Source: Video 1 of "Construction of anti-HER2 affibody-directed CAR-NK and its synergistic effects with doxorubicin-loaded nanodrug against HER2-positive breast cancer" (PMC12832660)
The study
The authors engineer the human natural killer line NK-92MI to carry a chimeric antigen receptor (CAR) against HER2, using a small affibody protein or a conventional antibody fragment (scFv) as the binding domain, and test these cells on human breast cancer lines, with and without irradiation and doxorubicin nanoparticles.

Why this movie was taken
To watch effector and target cells together live. Effectors are NK-92MI cells with the affibody ABY-025 CAR (Affi1 CAR-NK); targets are HER2-positive SK-BR-3 breast carcinoma cells, seeded a day earlier in a confocal dish. The matching figure gives an effector-to-target ratio of 1:1. Single transmitted-light panel, described as phase contrast, 10× objective, no fluorescent marker. Methods state one image every 2 min for 4 h; whether the file covers all of this is unsure. No clock, scale bar or cell labels are visible in the two frames seen.

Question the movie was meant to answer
How do the CAR-NK cells and the tumour cells behave and interact over time in co-culture?

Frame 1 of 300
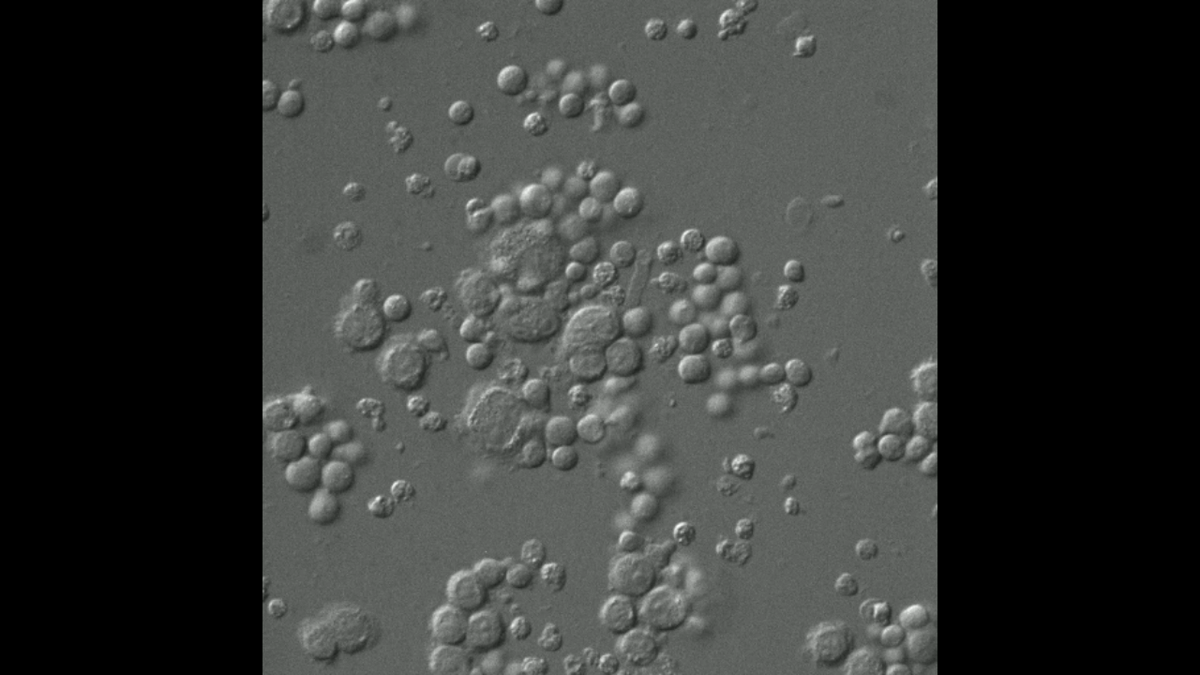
Two human cell lines share this dish: SK-BR-3 breast carcinoma cells, which amplify the HER2 gene and crowd the receptor onto their surface, and NK-92MI killer cells, which make their own IL-2 and carry a HER2-binding affibody CAR. From other work, CAR engagement triggers an immune synapse: the killer cell rearranges its actin, moves its lytic granules to the contact and releases perforin and granzymes, so the target blebs, swells or lyses. The experiment probes whether these killers find, hold and destroy the tumour cells.

Without labels, I infer identity from form. The large, granular cells with ragged, partly spread margins, grouped in the centre, are probably SK-BR-3; the smaller, smooth spheres are probably NK-92MI. Many of these killers sit in grape-like clumps, some above the focal plane, as NK-92 lines normally grow, so clumping alone does not show target recognition.

Several probable killers already touch the central tumour cells, so the encounter has begun, though contact does not prove a synapse or killing. Small, coarse-textured, shrunken bodies scattered between them are probably dying or dead cells. They could predate the co-culture, and so could the roughness of some tumour cells; this frame gives the baseline for later damage.

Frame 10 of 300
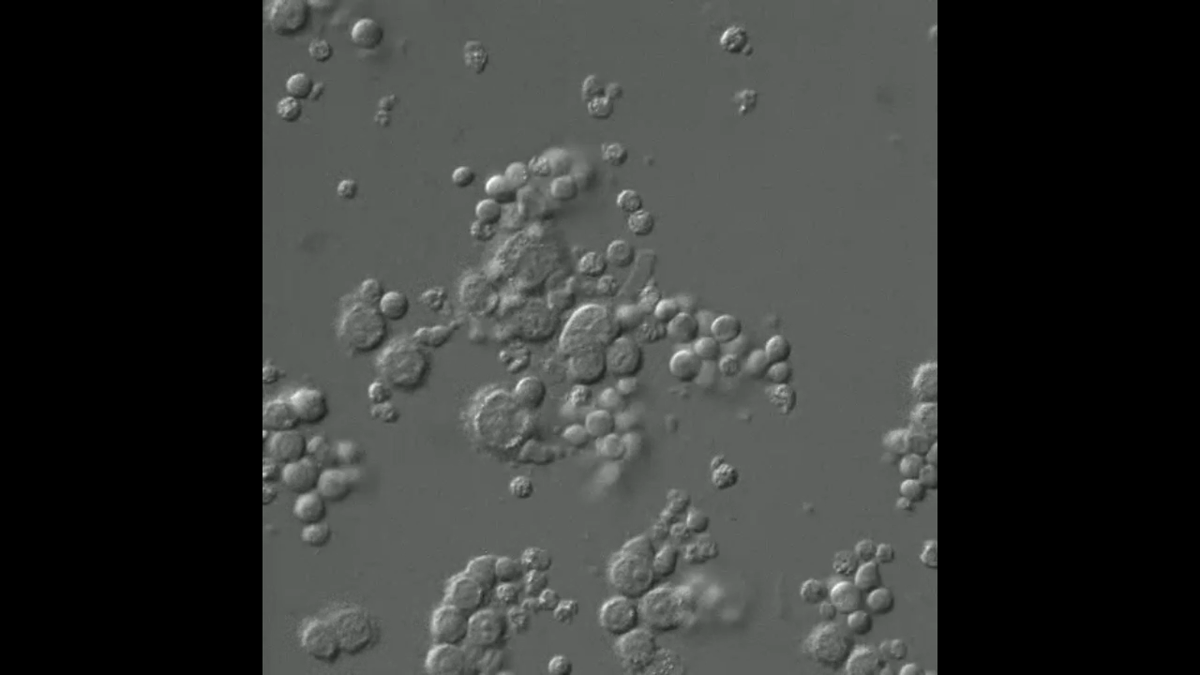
The probable killer cells are regrouping around tumour cells that stay anchored. The loose clump beside the central tumour group shifts as a body and narrows into a chain reaching the large, smooth oval cell. Below, the string of spheres that linked two tumour groups breaks, and a compact clump now sits between the oval cell and its ragged neighbour. NK cells probably drive part of this by crawling and pulling on one another through adhesion molecules such as LFA-1, but isolated shrunken bodies also travel far, so medium flow contributes. Movement toward tumour cells therefore does not yet show directed homing.

Staying put helps identify cells: the large, smooth oval cell and its two neighbours hold position, so they are probably SK-BR-3 too, and not every target is ragged. At the ragged cell's lower edge, a rounded cell becomes angular, then elongated, possibly a killer spreading on its target. I see no clear tumour-cell lysis; any cytotoxic signalling at these contacts is hidden.

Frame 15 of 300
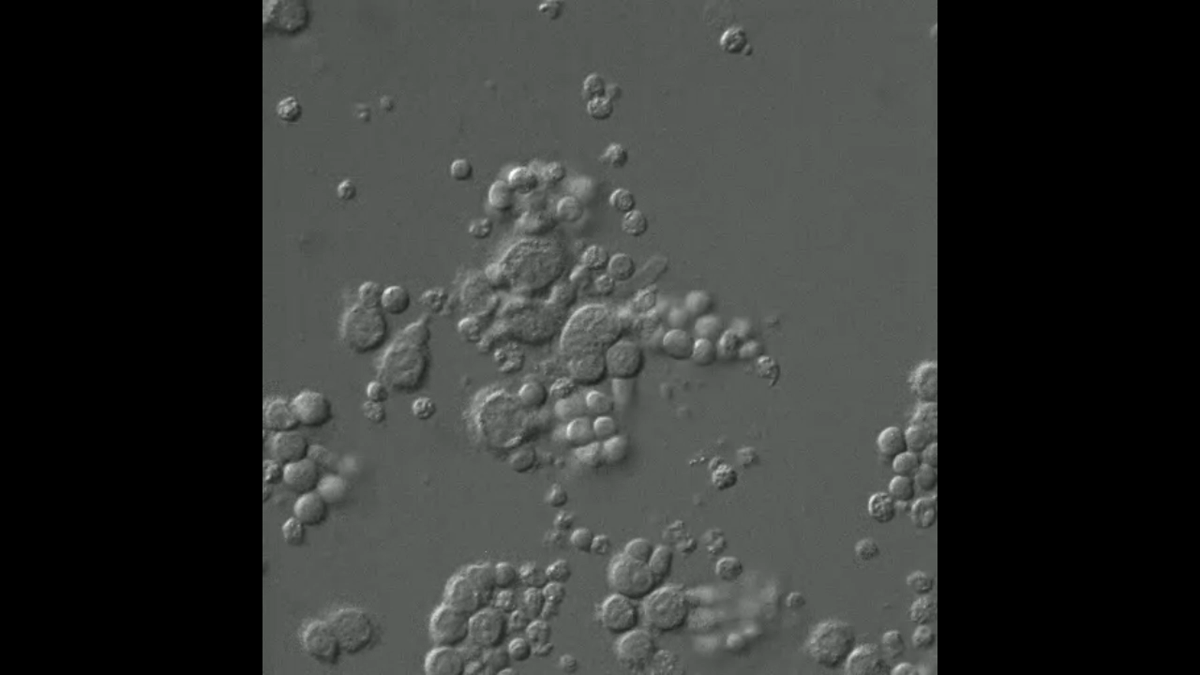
The contacts are proving unequal: one killer appears to engage a target while whole clumps come and go. Beside the left-hand tumour pair, a small elongated cell closes on the lower ragged cell and settles on its upper edge, turning the pair pear-shaped. This is probably a killer pressing onto its target as actin builds a broad contact, although a tumour-cell protrusion could look similar.

Elsewhere, the clump covering a tumour cell at the lower right leaves within a few images, and the anchored cell beneath remains intact. Killers beside the lower central group gather, then drift out of focus. Adhesion between killers thus seems firmer than their hold on these targets, with flow probably helping to carry clumps away.

The elongated candidate under the large ragged cell rounds up in place and stays against the target's lower edge. That weakens my reading of stable spreading there, but not of a lasting contact. No tumour cell clearly bursts or blebs, so killing remains unproven.

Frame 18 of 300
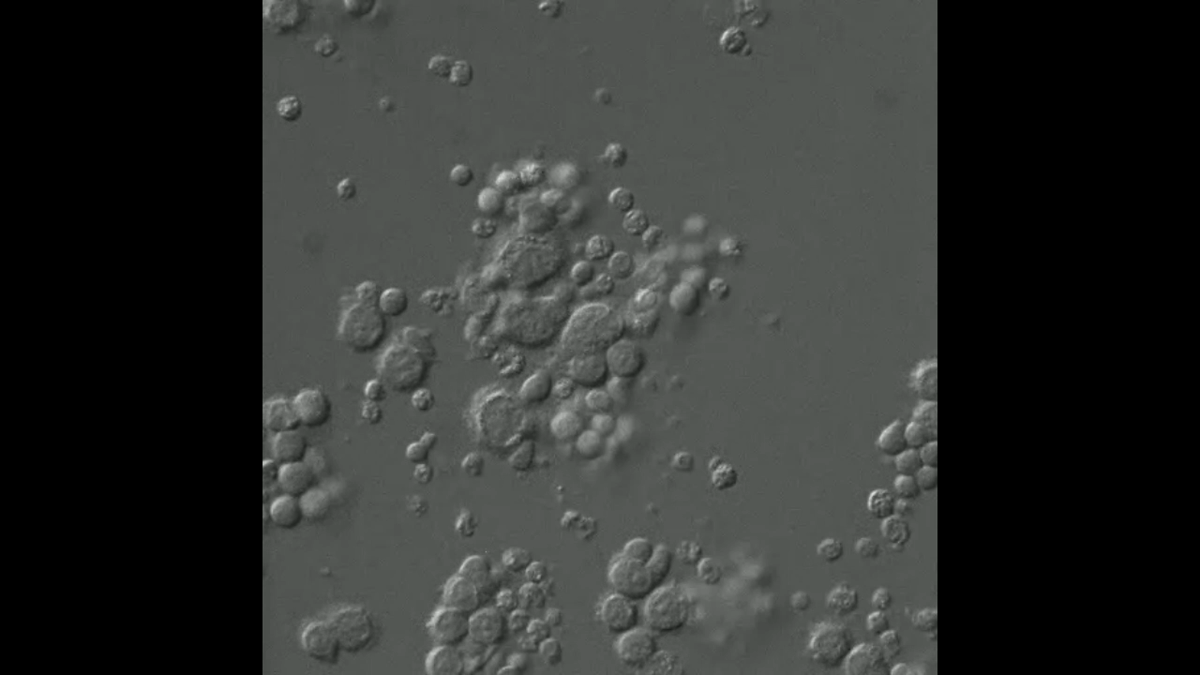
The killer clusters behave like tethered rafts: their free ends swing while their bases stay close to the tumour cells. The chain beside the smooth oval cell swings upward as a loose group and partly lifts out of focus, but its base stays near the granular cells at that tumour cell's edge. The clump beside the lower central group returns to focus and then blurs again, so my earlier "drift" was probably movement in depth rather than departure. Flow probably supplies much of this motion, with a few adhesive contacts holding each raft.

Single cells change shape more actively. The round cell on the large ragged target's upper edge becomes oval, as a polarising, crawling NK cell would. On the lower cell of the left-hand pair, the pear-shaped tip gives way to a broader, rough-edged lobe. This could be a killer flattening onto its target, or tumour-cell ruffling, so my synapse reading stays tentative. The large targets keep their outlines, with no visible lysis.

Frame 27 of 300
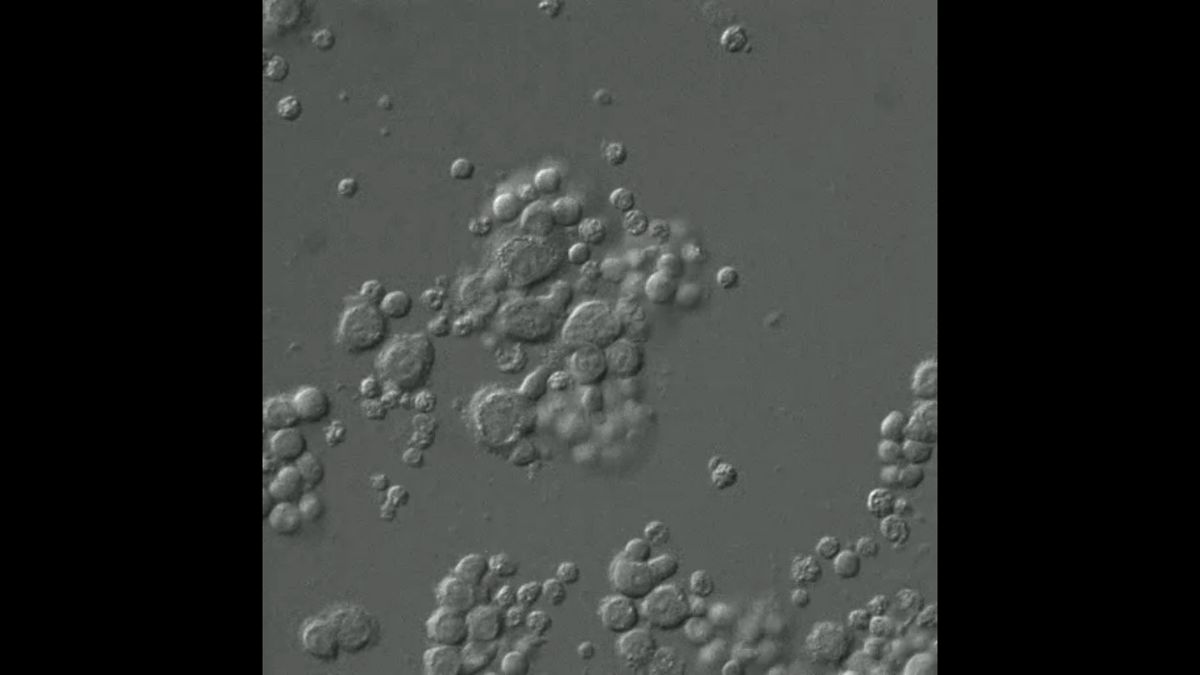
The clearest active behaviour comes from a small cell holding the upper edge of the large ragged target, probably a killer. It stretches into a spindle, rounds up, then elongates again into a pear shape with a narrow neck, while its base stays near the same spot. Cycles of actin protrusion and myosin contraction could drive this as the cell probes the target surface. A lasting, settled synapse would more likely leave it spread and still, so this looks like a dynamic tether, although CAR binding could help hold it.

On the left-hand pair, the lower cell loses its rough lobe and regains a round outline, so that lobe was either a short-lived killer contact or tumour-cell ruffling. Small granular bodies collect beneath it; probably these are dying cells carried there and caught, not fragments of this still-intact target.

The killer rafts keep swinging and changing focus beside their anchors. The large tumour cells remain whole, with no clear lysis.

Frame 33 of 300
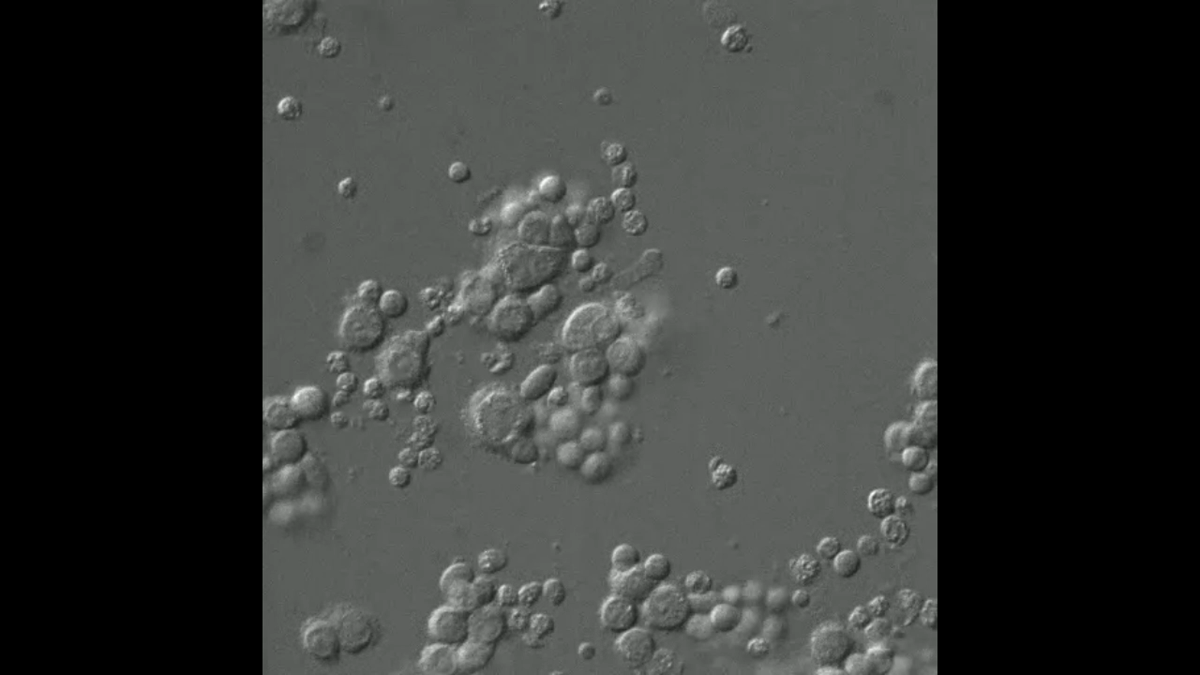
Two tumour cells contract abruptly while small, smooth cells are attached to them. These are the first target changes that could follow a killer's hit. In the lower central group, the uppermost large cell shrinks within an image or two and its nucleus blurs, while the two smooth cells on its upper side stay attached. Soon after, just below the uppermost granular target, a broad cell contracts in a single step into a smaller, rounder body as the finger-shaped cell on its shoulder shortens. Granzyme-driven collapse of the cytoskeleton could cause both, but so could ordinary loss of adhesion or, for the rounder one, pre-mitotic rounding; neither bursts.

The contact on the uppermost large granular tumour cell now looks more like an immune synapse than any before it. A second small cell wedges in beside the round one already there, and both flatten against the target along a broad, nearly straight border that lasts for at least two successive images. If these are killers, HER2–CAR binding and LFA-1 adhesion probably help hold the contact while actin spreads it; crowding could also flatten it, and granule release is invisible here.

On the large ragged target, the pear-shaped cell loses its narrow neck and becomes oval, supporting a dynamic tether.

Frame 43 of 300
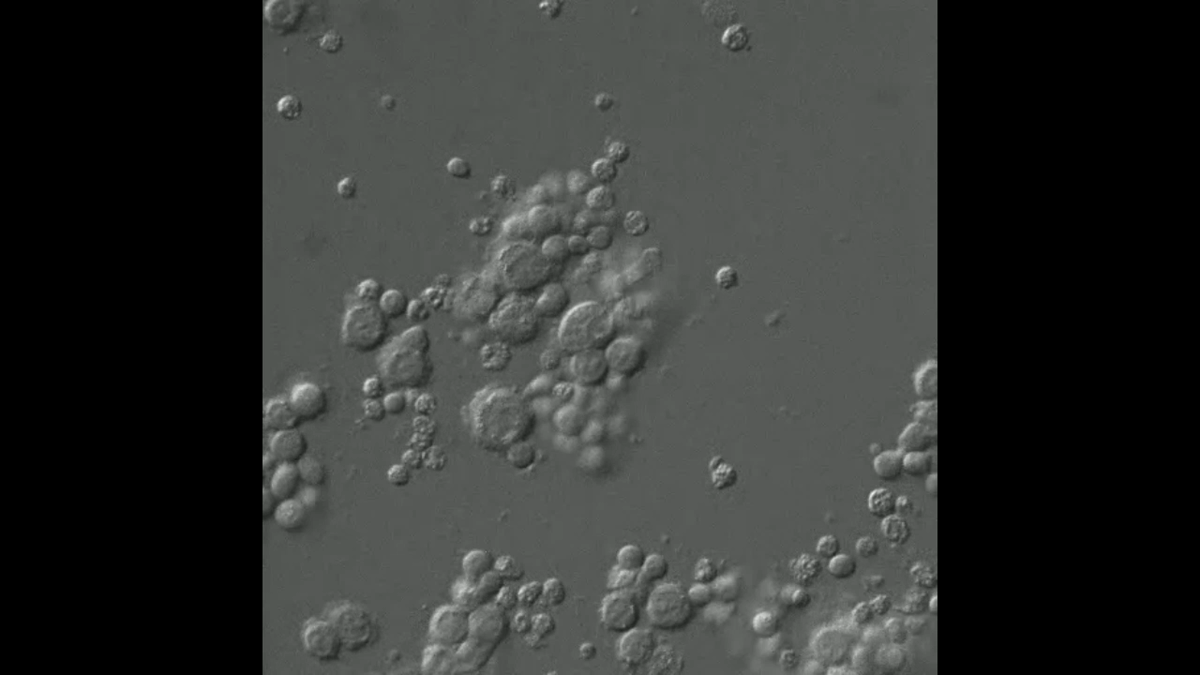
The tumour cell that contracted in the lower central group is now probably dying. It loses its smooth outline and visible nucleus and turns into a coarse mound, while its two attached smooth cells stay round and its tumour neighbours keep crisp rims. Apoptotic collapse after a killer's hit fits this, but the smooth cells' identity and any granule release are unseen.

The most synapse-like contact has loosened. The two probable killers flattened on the uppermost large granular tumour cell round up and shift, until several small spheres line its upper right side. The straight border is lost and the target changes from angular to oval. Crowding or brief adhesion explains this better than a stable synapse, though a killer can deliver granules and detach within minutes, so a sublethal hit remains possible.

The dynamic tether on the large ragged target also fails: its cell rounds up, then leaves the contact, probably joining the adjacent raft. That target stays whole.

One engagement strengthens. On the lower cell of the left-hand pair, a distinct small cell settles on the upper edge and becomes a wedge-shaped cap that persists. This favours a killer over tumour-cell ruffling, and CAR–HER2 binding could help hold it. The other contracted cell, below the uppermost target, keeps a rough margin without shrinking further.

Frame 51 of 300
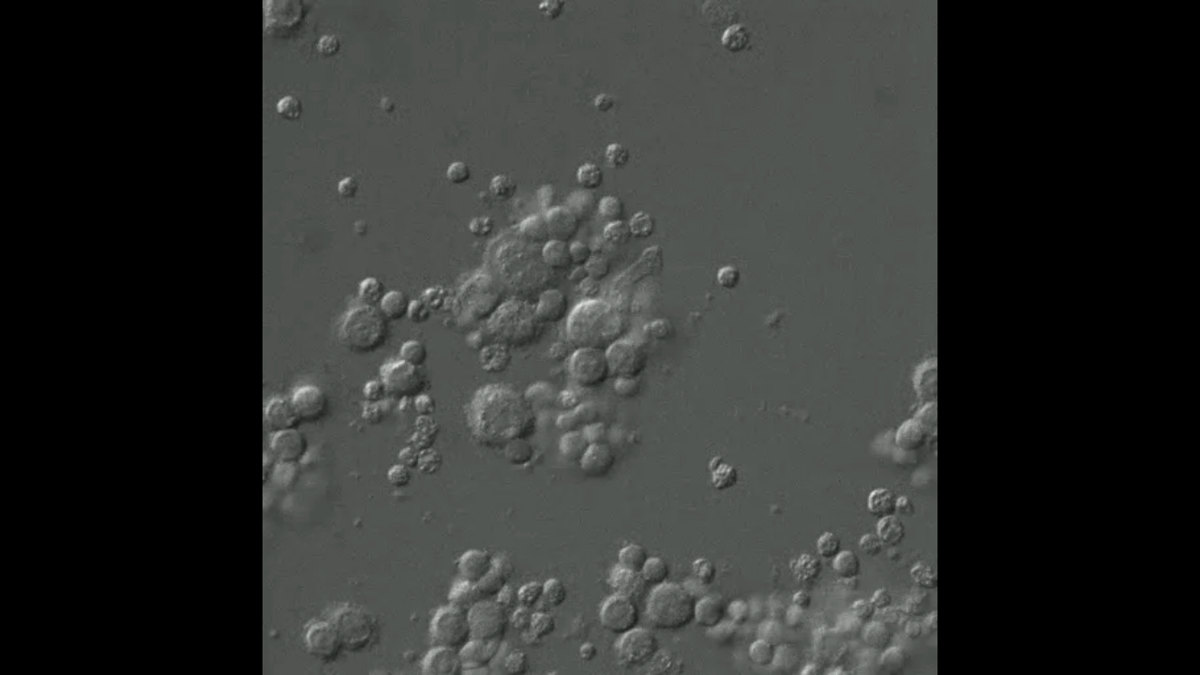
The lower cell of the left-hand pair gives the strongest sign so far of a killer-induced collapse. Its wedge-shaped cap first rounds into a sphere that keeps touching the upper edge. The broad, granular target then contracts within an image or two into a small, dense, angular body, opening a gap from its upper neighbour, and stays contracted to the end of the interval. If the cap is a CAR-NK cell, perforin and granzymes probably triggered caspases, with actomyosin contraction and water loss shrinking the target. Sudden detachment could also round it up, but its smaller, angular outline favours apoptosis. Granule release and caspase activity are invisible here.

The uppermost large granular target may be failing differently: with small spheres still at its edge, its sharp border fades over the last two images and it looks broader and flatter. Membrane rupture could cause this by letting cytoplasm leak out, though a focus change is not excluded.

In the lower central group, a large tumour cell beside the coarse remnant stays raised and round but loses its visible nuclear outline, probably by entering mitosis. The large ragged target and the smooth oval cell remain intact while the rafts beside them keep swinging.

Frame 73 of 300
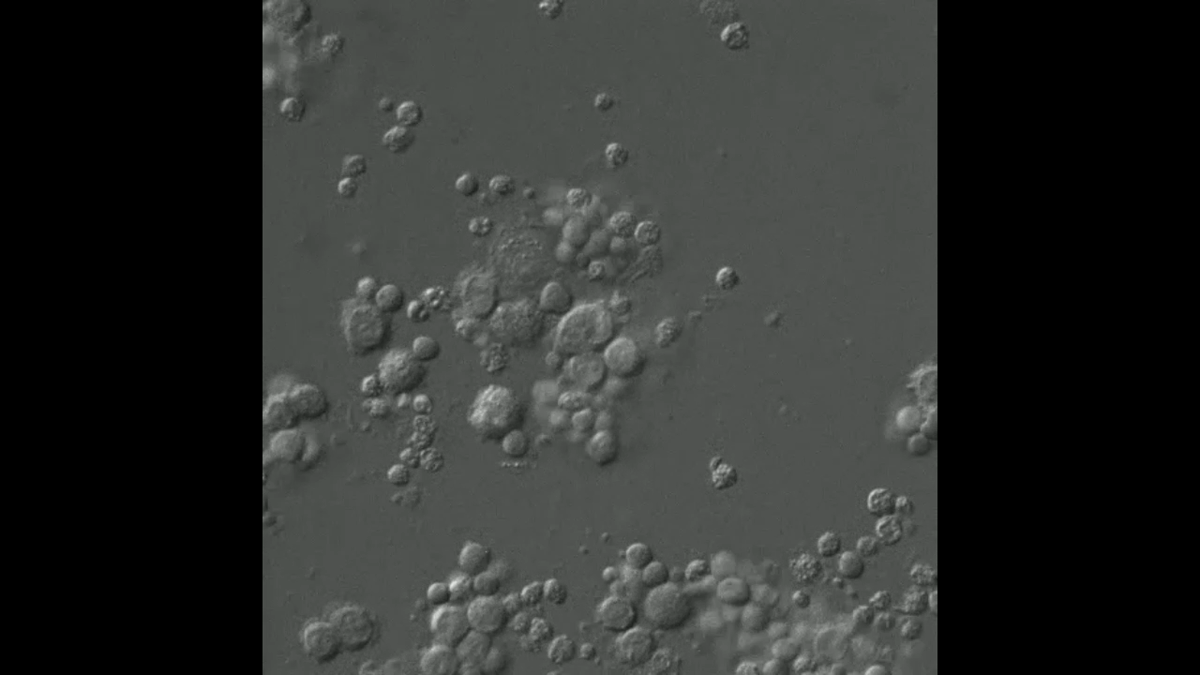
Two tumour cells now diverge in ways that fit two forms of cell death. The uppermost large granular target finishes losing its raised, sharp outline early and stays a flat, faint, grainy ghost while cells beside it remain crisp. This favours membrane rupture over the focus change I allowed for: perforin pores, or secondary necrosis, would let cytoplasm leak out. Killers had lined its edge before, and their raft now sits to one side, so a CAR-NK hit is probable but not shown.

The large ragged target pulls in its skirt within two or three images and becomes a smaller, taller, coarse ball that does not re-spread. A small, smooth cell, probably the one that has kept to its lower edge since the first images, is still there. Early apoptosis or loss of adhesion could do this, and knobbly surface blebs may explain the coarse texture.

The lower cell of the left-hand pair rounds and broadens a little but stays coarse and does not re-spread; this could be partial recovery or late swelling. The smooth oval cell becomes angular, with coarse internal structure, possibly early damage or reshaping.

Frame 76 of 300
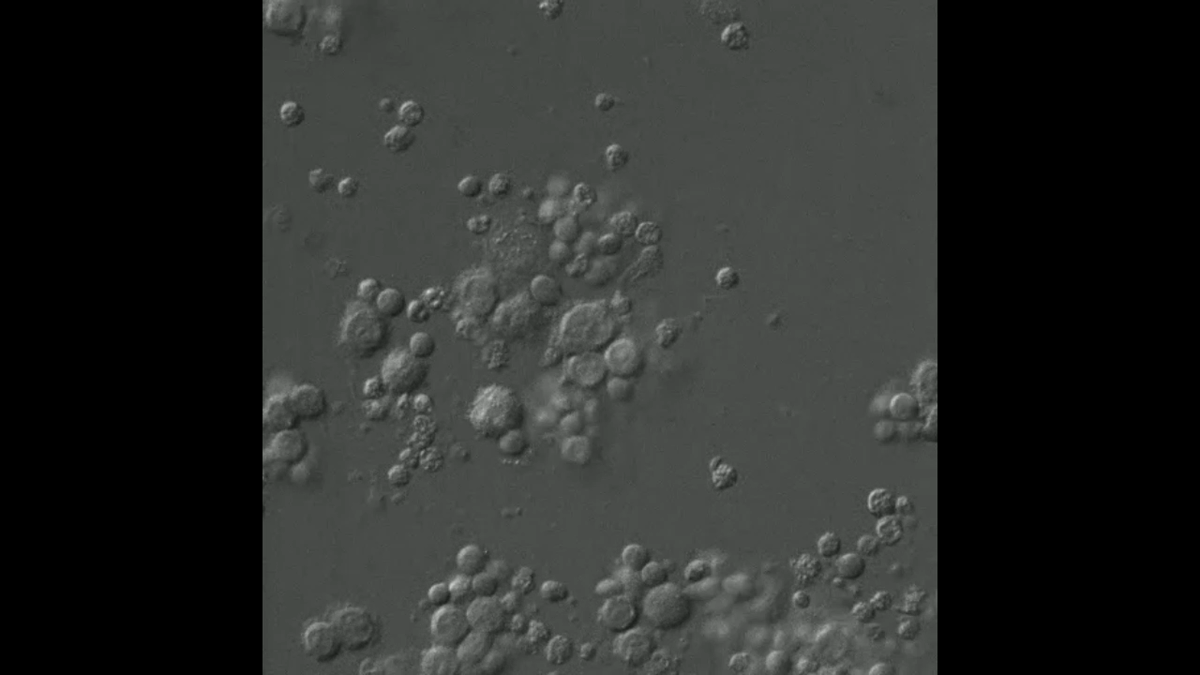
The killer rafts swing on their tethers again, while the probable death phenotypes neither reverse nor spread. The free end of the raft below the smooth oval cell and the raft on the tumour cells at the right edge both shift leftward. This shared direction suggests medium flow pulling on raised clumps more than coordinated crawling. Many shrunken bodies hardly move, probably because they rest on the dish, where drag and adhesion hold them.

The ghost of the uppermost granular target does not regain its raised outline; only its grains look slightly crisper, as expected of organelles and cytoskeleton left on the dish by a ruptured cell. The large ragged target stays a compact, coarse ball, with the probable killer still against its lower edge. That contact outlasts the raft's movement, so adhesion, perhaps through the CAR and LFA-1, is plausible, but it does not show granule release.

The smooth oval cell keeps its boundary and its inner contours change only slightly, so my suspicion of early damage there gains no support.

